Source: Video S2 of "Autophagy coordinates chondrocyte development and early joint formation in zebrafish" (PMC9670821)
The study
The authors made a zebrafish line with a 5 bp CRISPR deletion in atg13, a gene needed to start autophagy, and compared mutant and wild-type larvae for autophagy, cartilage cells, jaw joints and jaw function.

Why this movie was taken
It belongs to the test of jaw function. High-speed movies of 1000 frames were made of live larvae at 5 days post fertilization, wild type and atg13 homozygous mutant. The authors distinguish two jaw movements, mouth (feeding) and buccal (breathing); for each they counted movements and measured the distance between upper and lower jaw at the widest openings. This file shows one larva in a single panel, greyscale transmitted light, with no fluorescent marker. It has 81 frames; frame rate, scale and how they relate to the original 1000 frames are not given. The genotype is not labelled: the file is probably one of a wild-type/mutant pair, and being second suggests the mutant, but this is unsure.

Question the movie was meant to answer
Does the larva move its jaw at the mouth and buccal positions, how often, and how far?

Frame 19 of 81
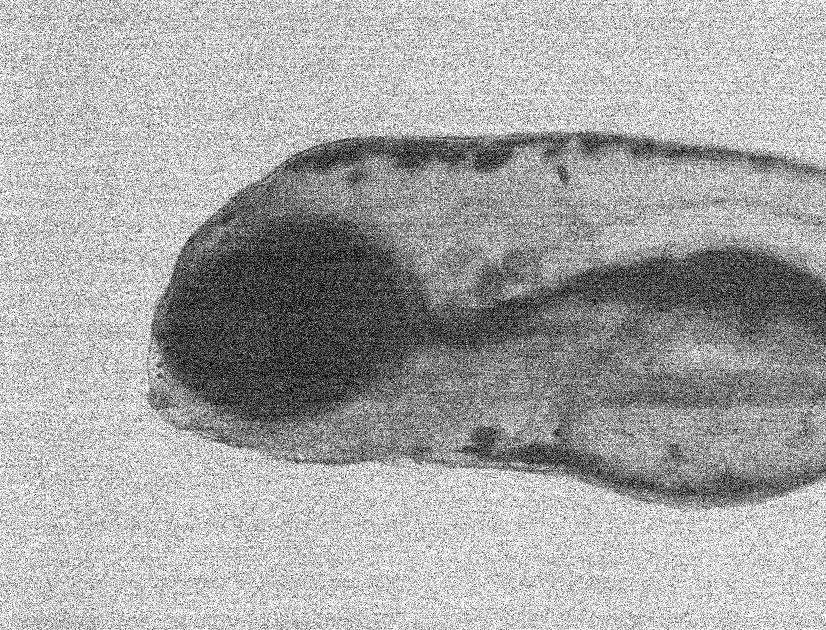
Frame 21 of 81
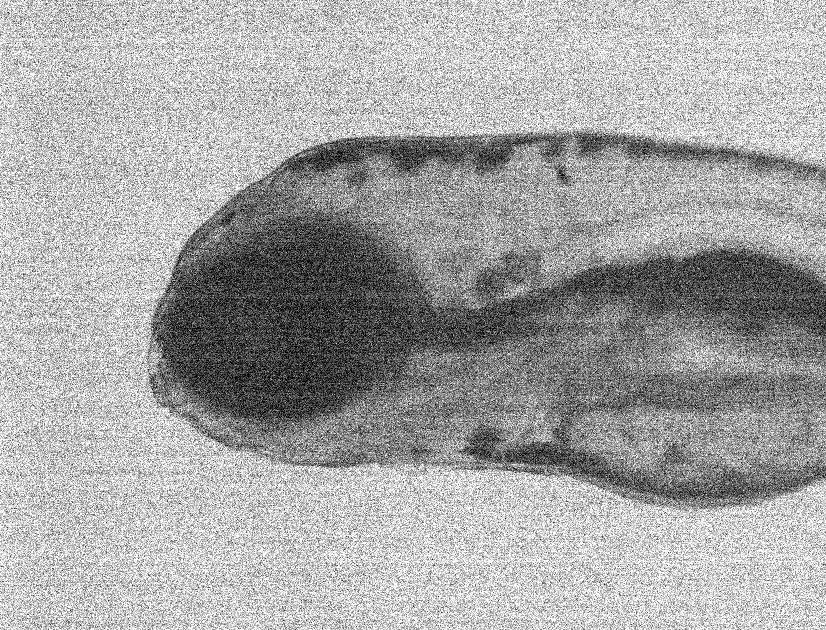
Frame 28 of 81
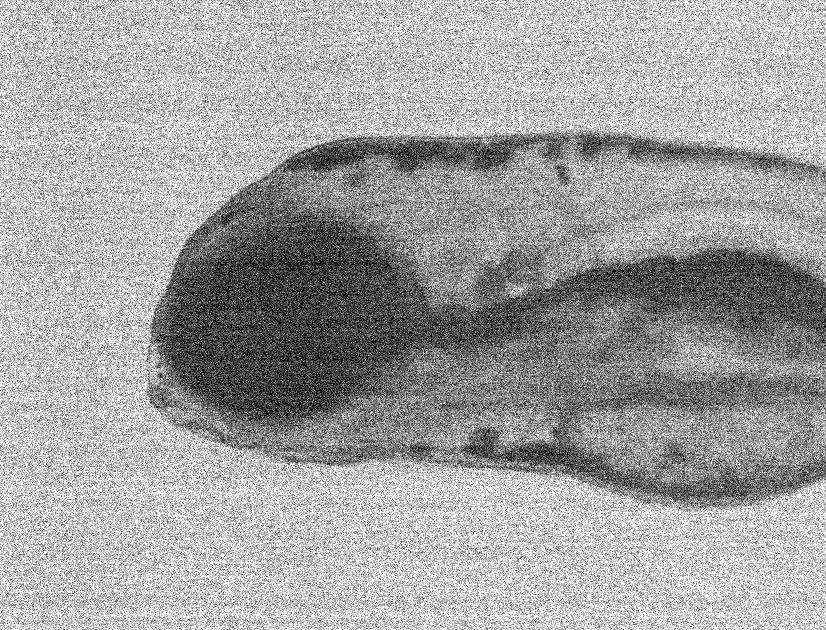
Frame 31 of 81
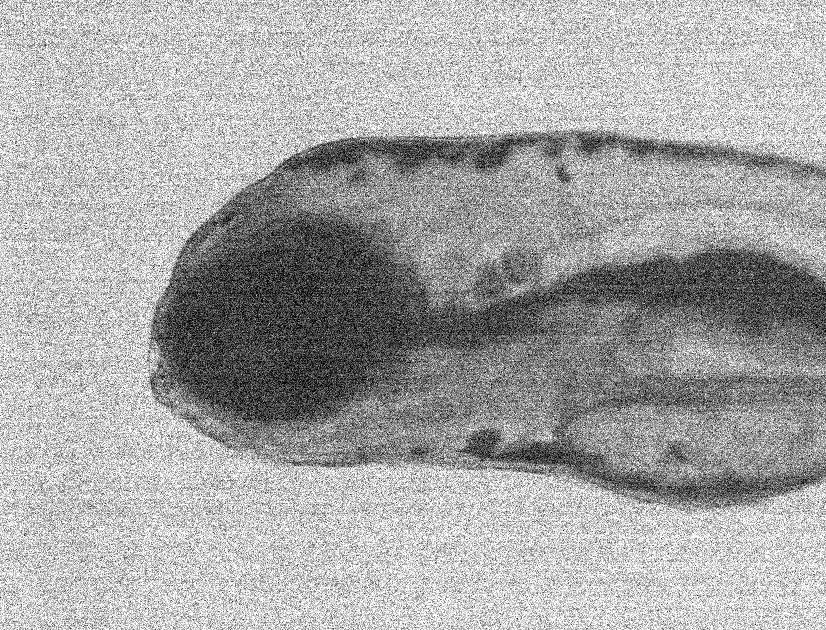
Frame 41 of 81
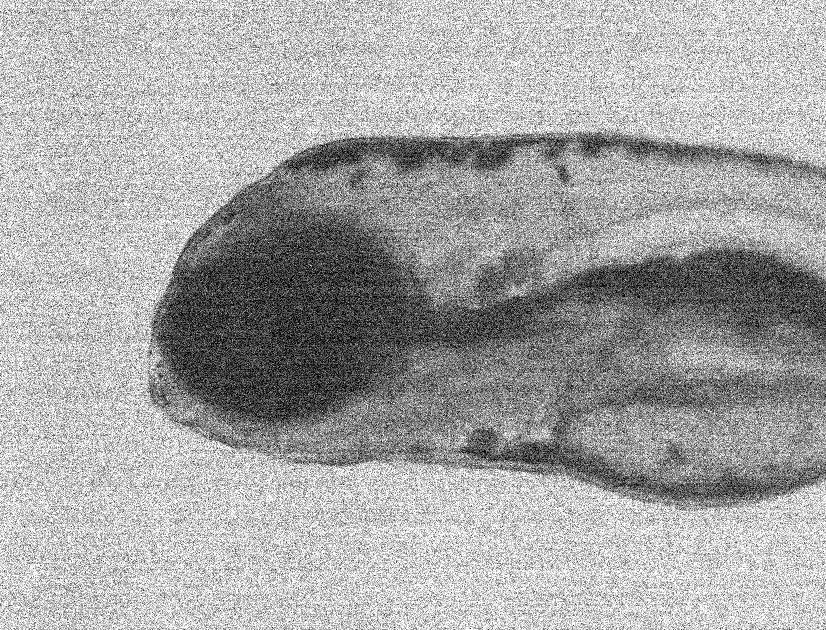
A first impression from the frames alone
Mouth floor constricts before the jaw drops, and the pull spreads backward. Seen: at frames 12, 25, 37, 40, 44, 47, 70 and 76 the floor under the eye is drawn in while the mouth is still shut. In all but 37 the jaw drops in the next frame (13, 26, 41, 45, 48, 71, 77), and the drawn-in stretch then reaches behind the eye. Jaw openings occupy about a quarter of frames, so seven of eight is unlikely by chance. Known: the protractor hyoideus constricts the larval mouth cavity [PMC4601018] and in adults lifts the hyoid and lowers the mandible [PMC2270811]. Inference: one muscle may perform both actions, with the jaw held up until the adductor mandibulae releases it. The larva might thereby expel water through the gills just before opening. Mouth and buccal movements, scored separately in the study, could then be phases of one stroke. The shift is only about 1.5-2% of eye height, and coarse sampling could alter the apparent order.

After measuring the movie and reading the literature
Mouth floor lifts before some jaw openings
In one young zebrafish, 7 of 18 jaw openings came right after a frame in which the mouth was still shut but the front of its floor had lifted slightly and the floor behind had bulged down; the other 11 openings showed no such lift.

The first reader's frames are right, but the rule is narrower than it sounds. The larva opens its jaw in 19 of 81 frames. Of the 18 openings with a frame before them, 7 follow a shut-mouth frame in which the floor under the eye is lifted by 1.2-3.1 px. Eleven do not. In 7 unled openings that could be compared with post-opening frames, the floor was slightly lower than rest beforehand (+1.1 px, p=0.004), and averaged over all pre-opening frames front lift is not significant. A squeeze before every stroke is therefore not shown.

The lifted frames are nonetheless not noise. Tracking without the list recovered the same eight. Seven lead at once to an opening (p=0.0005) and none follows one. Across thresholds and cut-offs, 5-7 lead and 0-3 follow. The body and back are still. While the front lifts, the floor behind the eye bulges down, then is drawn in when the jaw is open. The rear bulge is larger before than after openings (p=0.0001), and weaker but present without the led frames (p=0.009, or 0.07 without weak openings).

The order depends on frame time. The supplement gives 1 frame per second, Methods high-speed. Heart coherence, multi-frame strokes in the other clip and a published gape rate suggest several frames per second, but the full-rate recording is needed and is not here. Row-by-row scanning would give about 2 false leads of 18 and no rear bulge.

The other clip, probably wild type, gives weak support. One of five strokes starts from rest with the floor lifted and mouth shut; most floor-in frames there follow hyoid depression, like ordinary compression. The rear bulge is absent. With one fish per clip nothing can be said about atg13.

Muscle and water flow are untested. The protractor hyoideus is described as lifting the hyoid and lowering the jaw and as constricting the larval mouth, so one muscle could do both; nothing here shows it.

The paper counts mouth and buccal movements and measures width, without order, in the text found, Figure 3 and supplement; the Fig S4 image could not be viewed. The nearest work I opened is early head compression in feeding adult cichlids. What remains new is small: a shut-mouth front lift with rear bulge before 7 of 18 openings in one larva.

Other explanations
1. Aliased order, about 20%. The supplement says 1 frame per second, Methods says high-speed. At a true 1 fps neighbouring frames may belong to different strokes. Against: coherent heart-region motion (lag-5 autocorrelation 0.82), wild-type strokes running over 3-4 frames amid quiet, and a published 5 dpf gape rate near 0.8 Hz, which implies about 3-4 fps. All indirect; the deciding test, the full-rate original with time stamps, cannot be run here.
2. Compression ending one breath rather than preparing the next, about 15%. It fits most floor-in frames in the other clip. Against: here 0 of 8 lifted frames directly follow an opening.
3. Row-by-row scanning, about 5%. If scanned top to bottom the floor is recorded about 11% of a frame after the tip. About 2 of 18 false leads expected; 7 seen, p=0.002. It does not give the rear bulge on the same rows.
4. Heartbeat or head movement, under 5%: R=0.38 for heart phase, n=8, too few to exclude a weak link; the back is still.

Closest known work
Nearest: PMC12511344 (opened): algae-feeding adult cichlids show an initial head compression before expansion; the piscivore shows front-to-back waves of expansion and compression. Same: compression early in a stroke, front-to-back order. Left as new: a larva, spontaneous strokes, front lift with rear bulge while the mouth is shut, 7 of 18 openings in one fish.
PMC2270811 (opened): protractor hyoideus mainly elevates the hyoid and also depresses the mandible. Same dual action; no filmed order.
PMC4601018 (opened): larval protractor hyoideus constricts the buccal chamber; opening modelled with it and intermandibularis. No timing.
PMC12517347 (opened): cites the cichlid preparatory phase (Liem 1978). Adult, suspensorium adduction.
PMC4203728 (opened): catshark embryos compress with the mouth closed, then gill slits open. Not related to the next gape.
PMC8265374 (opened): larval zebrafish gape at 18 fps; frequency and magnitude only in passages read.
PMC9923008 and PMC13749323, opened: irregular larval breathing; gular muscle anatomy; no such timing in passages read.

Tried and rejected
Integrated-intensity edges: noisier, replaced. Front lift over all pre-opening frames: not significant. Lift before every opening: rejected, unled frames show a lowered floor. Rear bulge in the other clip: absent. Drift, repeated frames and heart locking: not the cause. Scanning delay: insufficient. Particle path in the other clip: continuous over frames 19-22, no absolute time.

